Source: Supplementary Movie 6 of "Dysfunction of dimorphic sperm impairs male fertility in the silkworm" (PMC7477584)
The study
Silkworm males make two kinds of sperm, eupyrene (with a nucleus) and apyrene (without a nucleus). The authors use CRISPR/Cas9 to disrupt either of two genes, BmSxl or BmPnldc1, and examine sperm in the testes and in the male and female reproductive tracts, as well as male fertility.

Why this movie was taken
It belongs to a double-mating experiment, in which one wild-type female mates with a ∆BmSxl male and a ∆BmPnldc1 male. In the fertility tests each mating lasted 3 h; the mating order for this movie is not stated. The movie shows sperm from the bursa copulatrix, the female chamber that receives the spermatophore. Companion movies show the bursa after single matings with wild-type or mutant males. Single grey-scale panel that looks like transmitted light, with no fluorescent marker described. Scale bar 100 µm; frame interval and duration not given.

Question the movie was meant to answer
After mating with both mutant males, which kinds of sperm are present in the female's bursa copulatrix, and how do they behave?

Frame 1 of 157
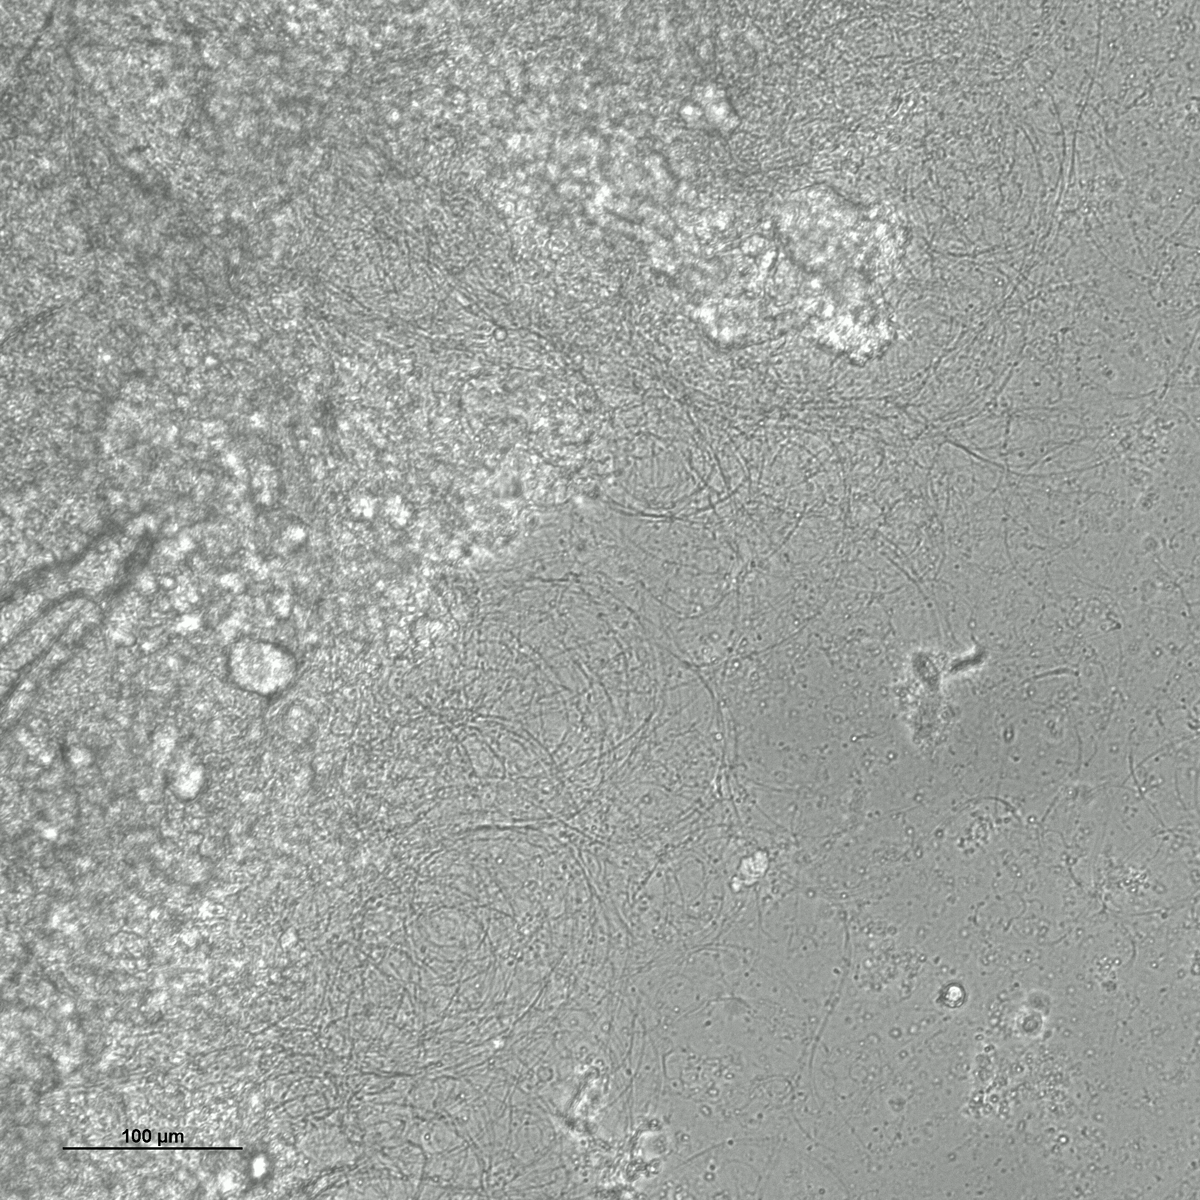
The bursa copulatrix receives the spermatophore, and in silkworms that packet carries two kinds of sperm: nucleated eupyrene sperm, which fertilise, and anucleate apyrene sperm, which cannot but are needed for eupyrene sperm to reach the spermatheca. In normal silkworms, apyrene sperm arrive as single cells, whereas eupyrene sperm arrive in bundles that come apart in the spermatophore (PMC8970482), helped by male secreted proteases and possibly by the stirring of apyrene sperm. Loss of BmSxl removes working apyrene sperm and loss of BmPnldc1 damages eupyrene sperm (PMC8970482), so this double mating asks whether one male's sperm can supply what the other's lack.

Here the female already holds abundant sperm. Long, smooth filaments leave the edge of a dense granular mass, probably spermatophore contents, and curve into overlapping whorls a little over 100 µm across; a finer, grainy texture fills the space between them. No clear intact eupyrene bundle is visible, though the mass could hide one. Long smooth filaments like these also appear in the companion movies of bursae after wild-type and ∆BmSxl matings but not after ∆BmPnldc1 mating, so they are probably freed eupyrene sperm from the ∆BmSxl male. Without a nuclear stain that stays an inference. A single frame cannot show which sperm move.

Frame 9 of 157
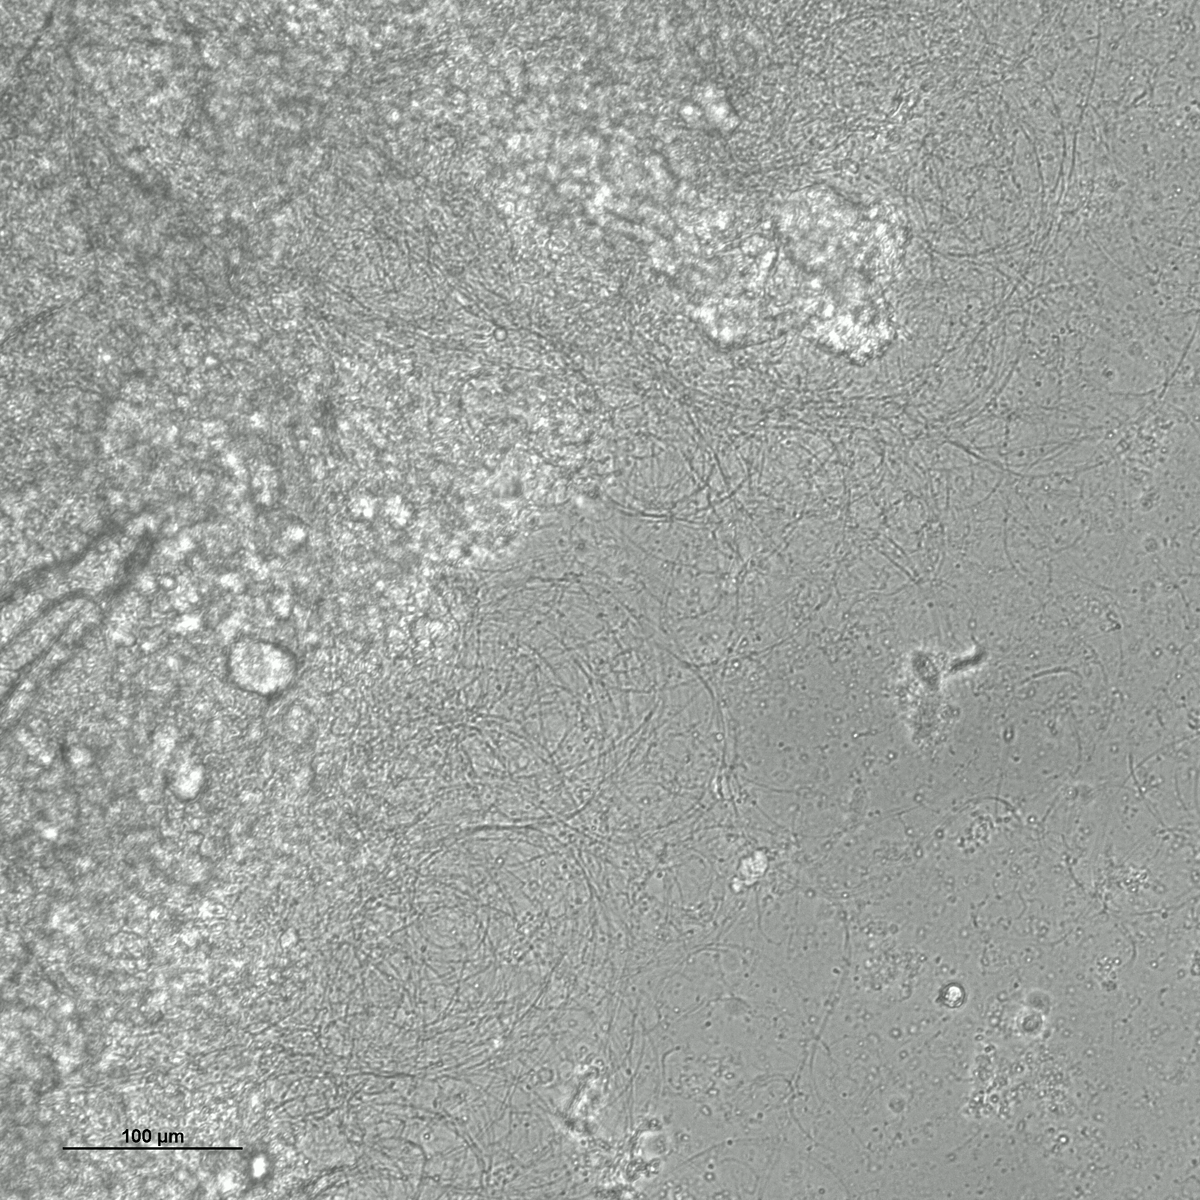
Two kinds of behaviour separate as soon as the scene moves. Most of the long sperm that form the whorls keep their courses, while the fine texture between and over them changes everywhere around the edge of the granular mass. The granular mass, the round vesicle and the debris fragment stay put, so this is not flow or drift of the preparation; small cells are driving themselves, presumably by flagellar beating.

The companion movies suggest who is who. After mating with a ∆BmPnldc1 male alone, the bursa seethes with fine, wavy, motile sperm and has no whorls; after a ∆BmSxl male alone, long smooth sperm lie practically motionless. The mixture here fits motile apyrene sperm working among quiet, long eupyrene sperm. In other moths, too, apyrene sperm are smaller and swim earlier, and eupyrene sperm move slowly if at all (PMC10926456). The apparent re-crossing of strands in the whorls is therefore probably mostly small sperm passing over long ones, with some jostling, and not the long sperm circulating. Without a stain this is an inference, and without the frame interval I cannot give a speed.

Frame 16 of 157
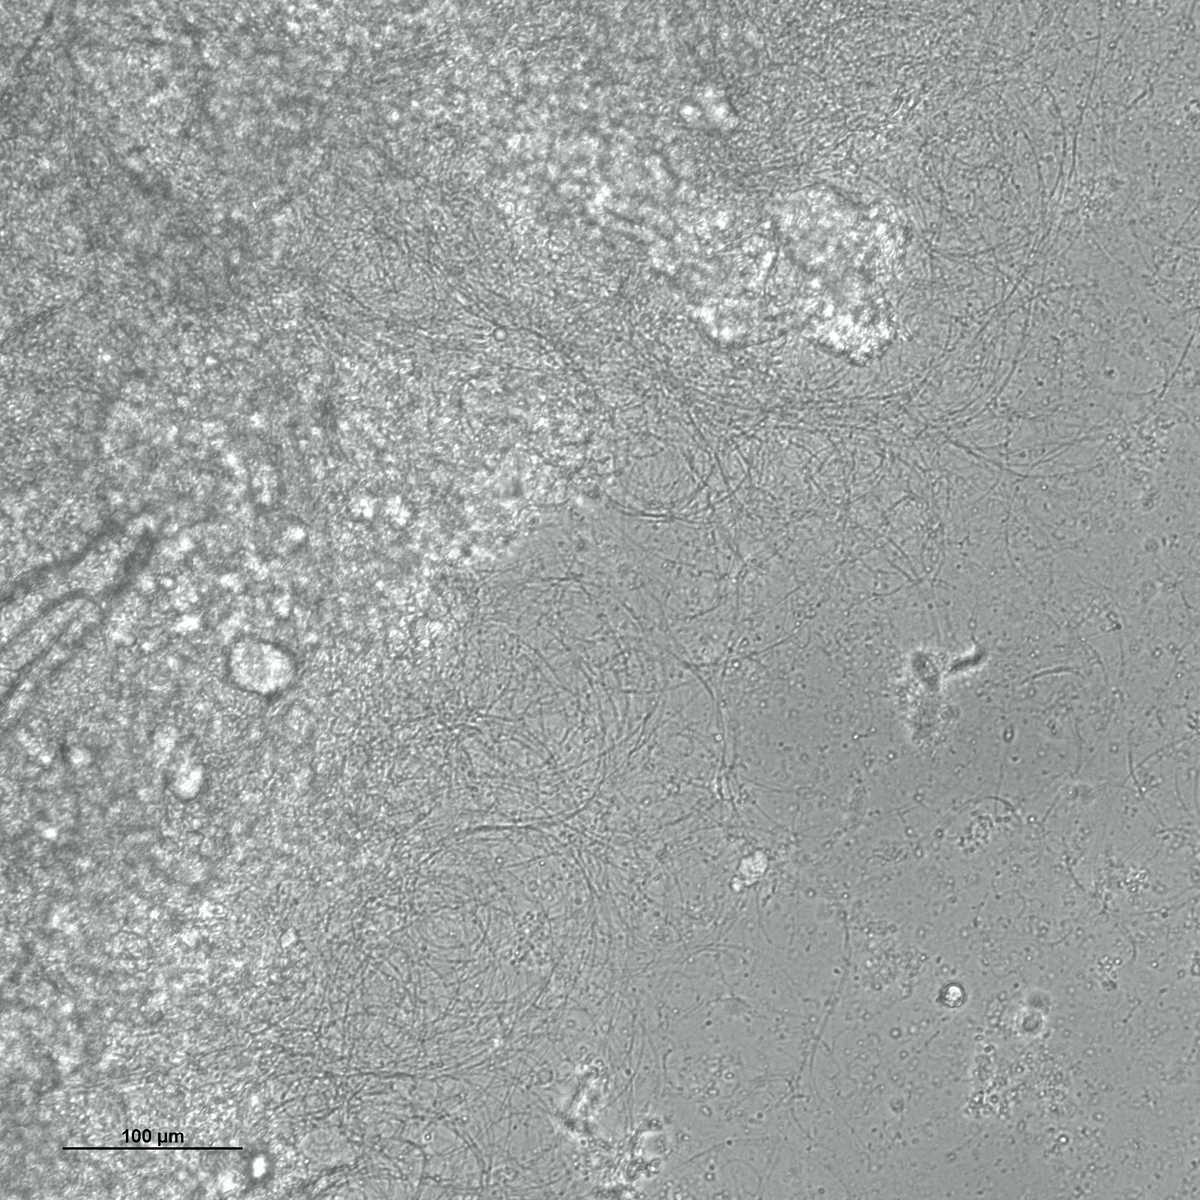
Motility is divided between the sperm, not just uneven. In and around the whorls the fine texture keeps changing, so the small sperm, probably apyrene, go on beating. The long sperm that outline the whorls, the thicker strand between the two lower whorls and the central rings of the lowest whorl all hold their positions. The tuft between the bright granular clump and the debris fragment shows both at once: its long strands keep meeting in the same V, while short, fine elements shift around them.

The thicker strand may be a few long sperm lying together, but it is too unclear to call a bundle remnant. The short dark filament beside the debris barely moves. Still sperm could be stuck, resting or immotile; stillness of the long type also matches the companion ∆BmSxl bursa, where motile apyrene sperm are absent. The whorls neither spread nor migrate, and no bundle opens.

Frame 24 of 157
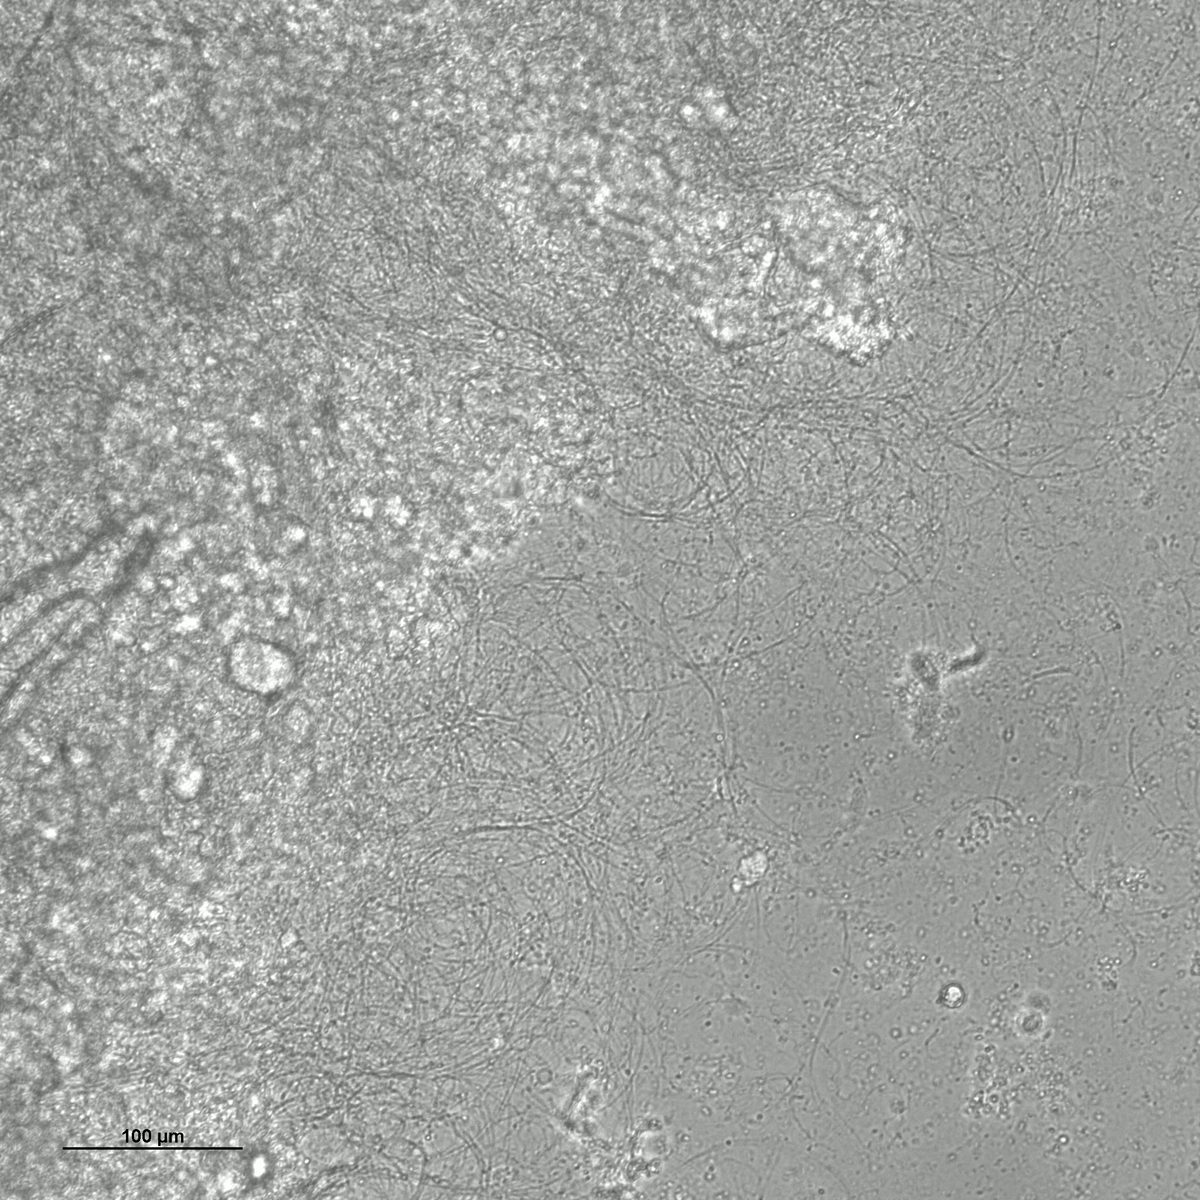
The small sperm keep working in place among long sperm that do not travel. Fine elements flicker through the two lower whorls in successive frames, while the curved strands of both whorls, and the central rings of the lowest, keep the same paths. The tuft above the debris fragment keeps its converging long strands as its surroundings change.

The long sperm probably make the whorls by their length alone. Moth eupyrene sperm are typically hundreds of micrometres long, so one cell can wrap much of a whorl a little over 100 µm across, and a crowded set of them will lie in nested curves even when quiet. Whether they were coiled by earlier swimming, by release from the spermatophore or by the preparation cannot be told here. I see no long sperm moving around a circuit.

The thicker strand and the short filament beside the debris remain almost still, and no bundle visibly opens.

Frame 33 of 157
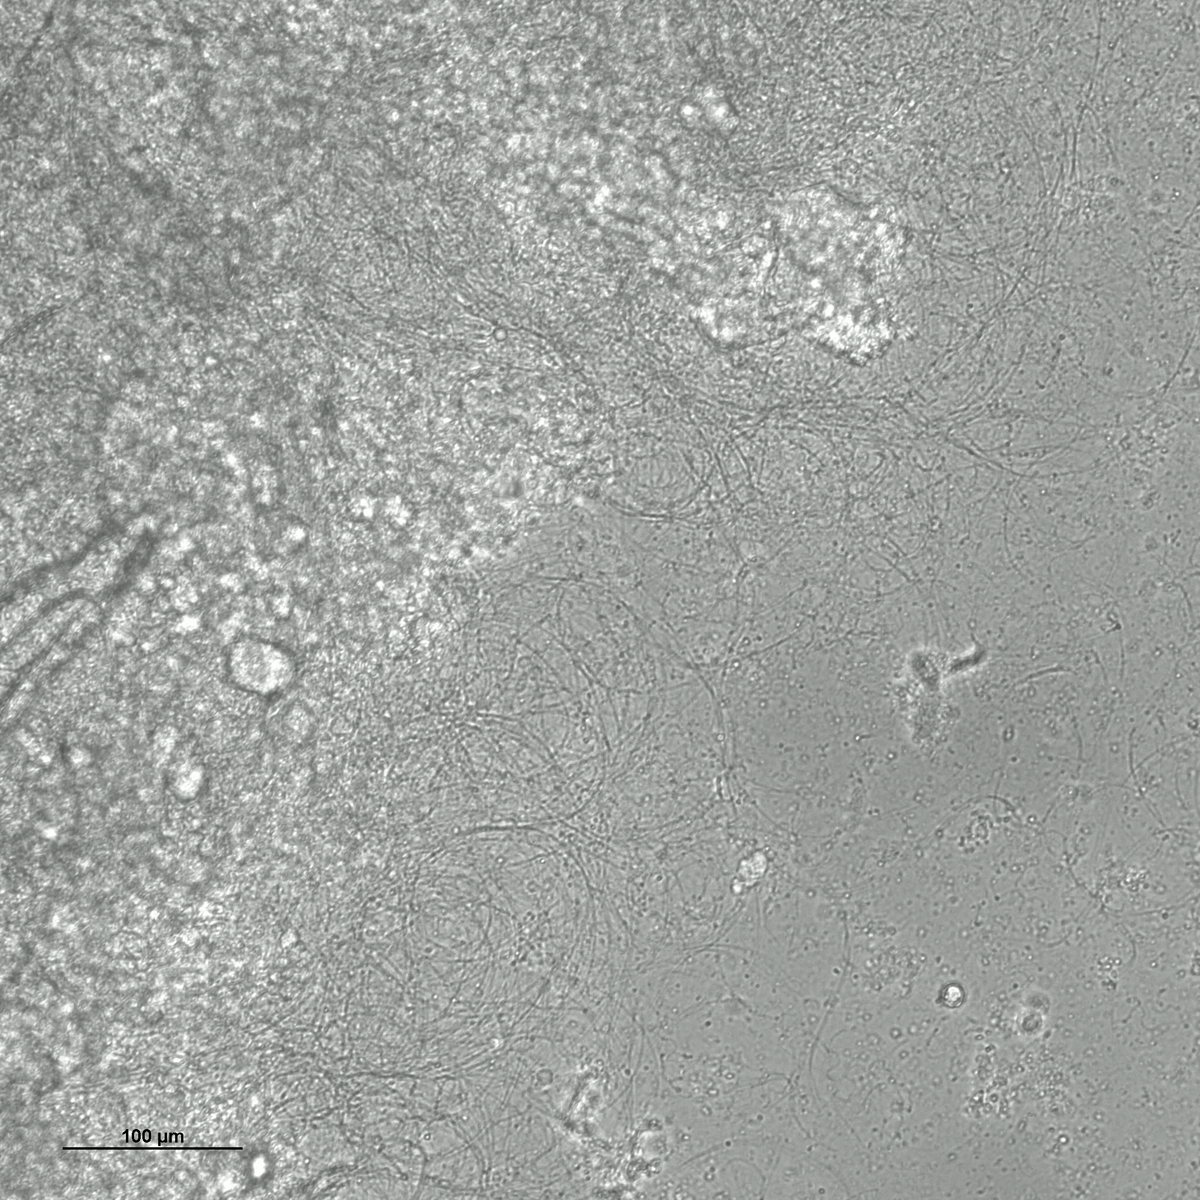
The long sperm keep the pattern they began with. In the lowest whorl the nested central rings, present since the first frame, are no clearer or tighter than before, and the outer curves have not moved; only the fine texture over them changes as small, motile sperm, probably apyrene, keep beating. The persistence of the same rings argues that these long sperm lie still and are not exchanging places.

At the edge of the whorl above that faces the granular mass, several long filaments converge on one spot that stays put, as it has since the start. They may be stuck there by secretion, tangled, or leaving the mass through the same gap; overlap at different depths could also make such a focus. It is not evidence of a eupyrene bundle. The thicker strand between the whorls still holds its place, with no visible release of sperm from it.

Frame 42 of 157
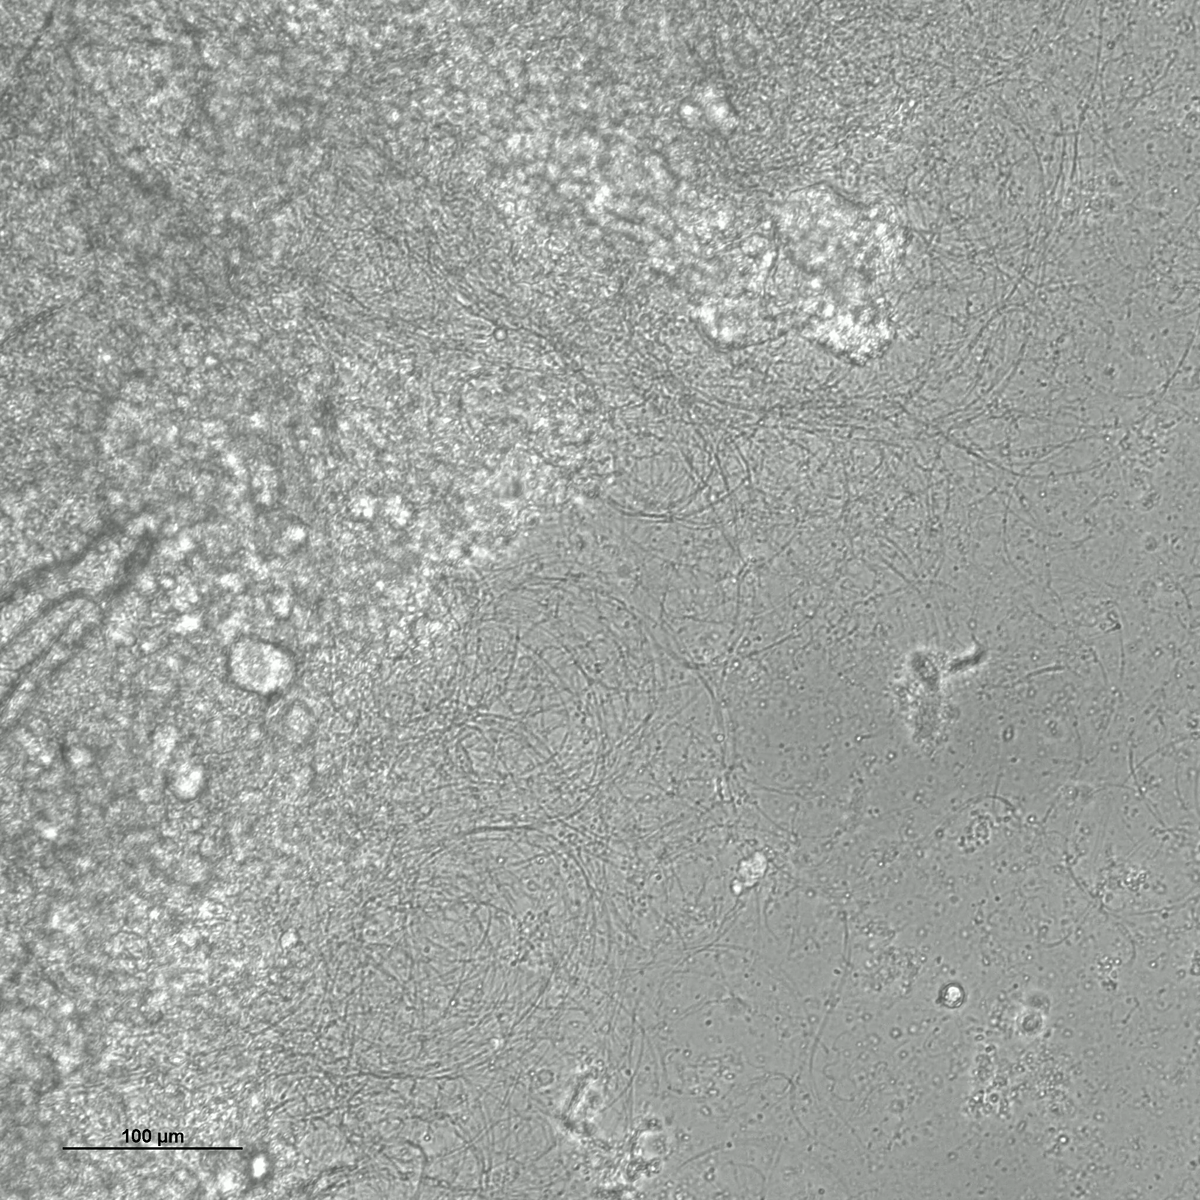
The lowest whorl now changes visibly. Its central rings, clear until now, fade within a few frames and are only partly recognisable by the end, while the curved rim around them does not move. Since still structures nearby keep their sharpness, this is not a general loss of focus. Small motile sperm probably crowd over the centre and hide the rings, or they push some of the inner long sperm aside or out of the focal plane; I cannot separate these.

Elsewhere the long sperm hold. The band beneath the bright clump keeps its course and branch point, the small whorl at the granular edge keeps its curved outline, and the star-like convergence in the upper of the two lower whorls remains. The fine texture around and beside the clump, where another set of ring-like long sperm lies, is among the busiest in the field. That fits motile sperm working between long, quiet ones. No sperm group advances into the fluid.

